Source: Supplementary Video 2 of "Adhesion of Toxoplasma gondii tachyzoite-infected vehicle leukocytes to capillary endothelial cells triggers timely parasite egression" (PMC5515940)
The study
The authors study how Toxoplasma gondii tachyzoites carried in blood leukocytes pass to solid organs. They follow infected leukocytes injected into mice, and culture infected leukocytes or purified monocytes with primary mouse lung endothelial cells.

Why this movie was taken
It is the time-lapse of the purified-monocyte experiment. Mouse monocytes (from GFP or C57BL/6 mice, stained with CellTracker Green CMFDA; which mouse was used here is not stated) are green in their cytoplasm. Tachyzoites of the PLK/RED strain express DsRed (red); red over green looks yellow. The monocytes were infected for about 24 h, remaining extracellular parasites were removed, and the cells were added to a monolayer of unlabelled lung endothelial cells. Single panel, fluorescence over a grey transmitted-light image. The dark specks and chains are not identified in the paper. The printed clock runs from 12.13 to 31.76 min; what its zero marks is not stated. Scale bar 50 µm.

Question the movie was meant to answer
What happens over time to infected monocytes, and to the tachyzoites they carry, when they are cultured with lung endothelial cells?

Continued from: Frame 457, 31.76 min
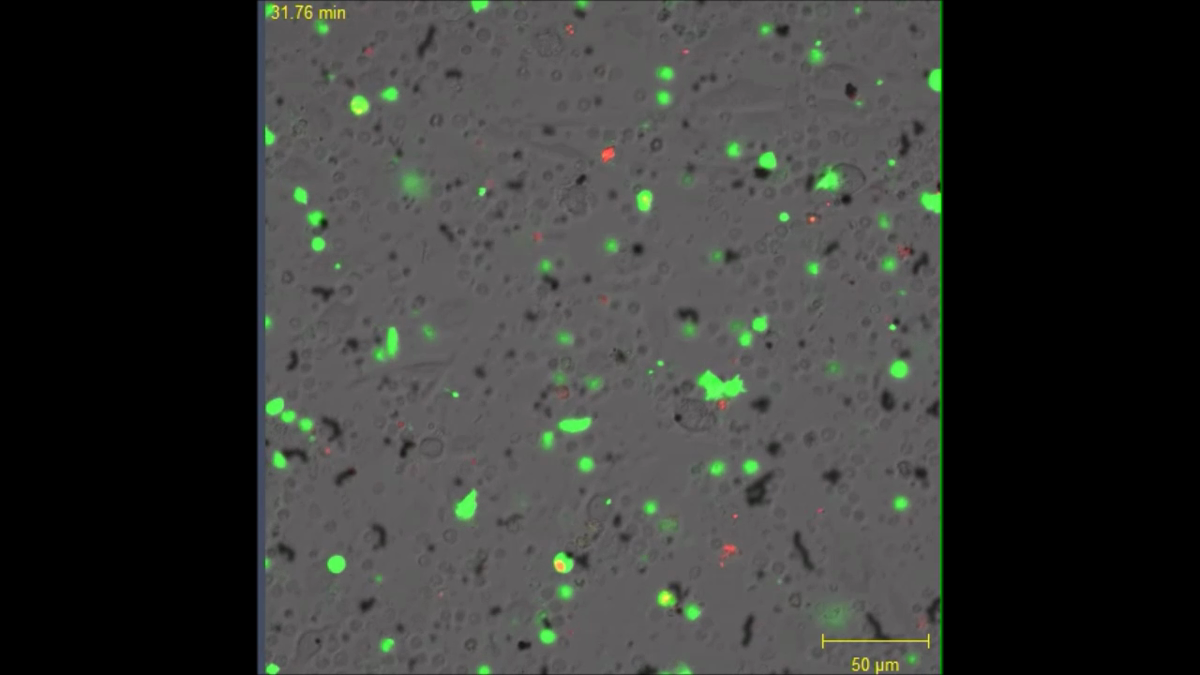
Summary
Monocytes that carry *Toxoplasma* are motile host cells with a parasite load that can outlast them. From 12 to 32 min, uninfected monocytes constantly extend and retract lobes and points, and some crawl, probably by actin protrusion and myosin contraction. Nine monocytes contain DsRed parasites and another touches a DsRed body. Most carriers stay round and nearly stationary, but from about 14.5 min one crawls, at net speeds from about 3 µm/min when turning to 16 µm/min. That brackets the roughly 10 µm/min reported for patrolling monocytes in mouse lung capillaries (PMC8485030). Its parasites travel with it, often at the rear. It pauses, switches fronts, touches another carrier for under a minute (20.4 to 21.2 min), moves off and probably leaves the field by 30.5 min. Three other carriers lose their cytoplasmic label while the DsRed stays: at 14.3 to 14.8, 16.8 to 17.4, and 30.1 to 30.7 min. Each empties within about 40 s, as expected for membrane rupture. Their parasites remain in groups. Several dim cells regained their label, and one emerged from a large, round, unlabelled cell that stayed behind, so dimming alone often meant defocus.

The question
The movie answers partly. Over about 20 min, the nine infected monocytes have different fates: three rupture and expose their parasites, four keep cargo and label to the end, one crawls away carrying its parasites and one blurs out of focus. Compare 12.13 with 17.56 min for the first two ruptures, 25.17 with 31.76 for the third, and 12.13 through 25.17 for the crawler. No full-sized uninfected monocyte emptied as abruptly, although they are far more numerous, so the rupture goes with infection. Parasite-driven egress, which is how the authors' caption reads it, is the likelier cause, but infection-induced host death is not excluded. No parasite visibly invades endothelium or transfers to another cell, and no monocyte can be shown to cross the layer, because the endothelium is barely visible and depth is not resolved. Without control cultures, an endothelial effect cannot be judged.

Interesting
First, exposed parasites hardly disperse. One group keeps a span of about 8 µm for 17 min; another loosens from about 10 to 13 µm, with one small body briefly apart. In the companion movie a tachyzoite pushes out of a labelled leukocyte, which then empties, and stays beside it, so staying put does not rule out egress. The groups may be immotile, or held by vacuole or host remnants; parasites lacking the pore-forming protein PLP1, which fail to open the vacuole membrane, also stay together as spheres (PMC6294395). I am confident of the persistence and unsure of the cause. Surface staining without permeabilisation, viability dye and a vacuole-membrane marker would separate these.

Second, the crawler usually keeps its parasites behind the active front, but not always. A bulky vacuole may be excluded from protrusive actin and might influence turning. This is one cell, so confidence is low to moderate. Tracking many carriers with labelled actin and vacuole membrane, against bead-loaded monocytes, would test it.

Third, a lobed DsRed body stays beside motile, uninfected monocytes from 12.13 to 31.76 min without visible uptake or invasion. It resembles the exposed groups, so it may come from an earlier rupture, but it could be dead parasites or debris. Persistence near them is fairly clear, identity is not. Confocal imaging with viability and parasite-surface markers would tell.

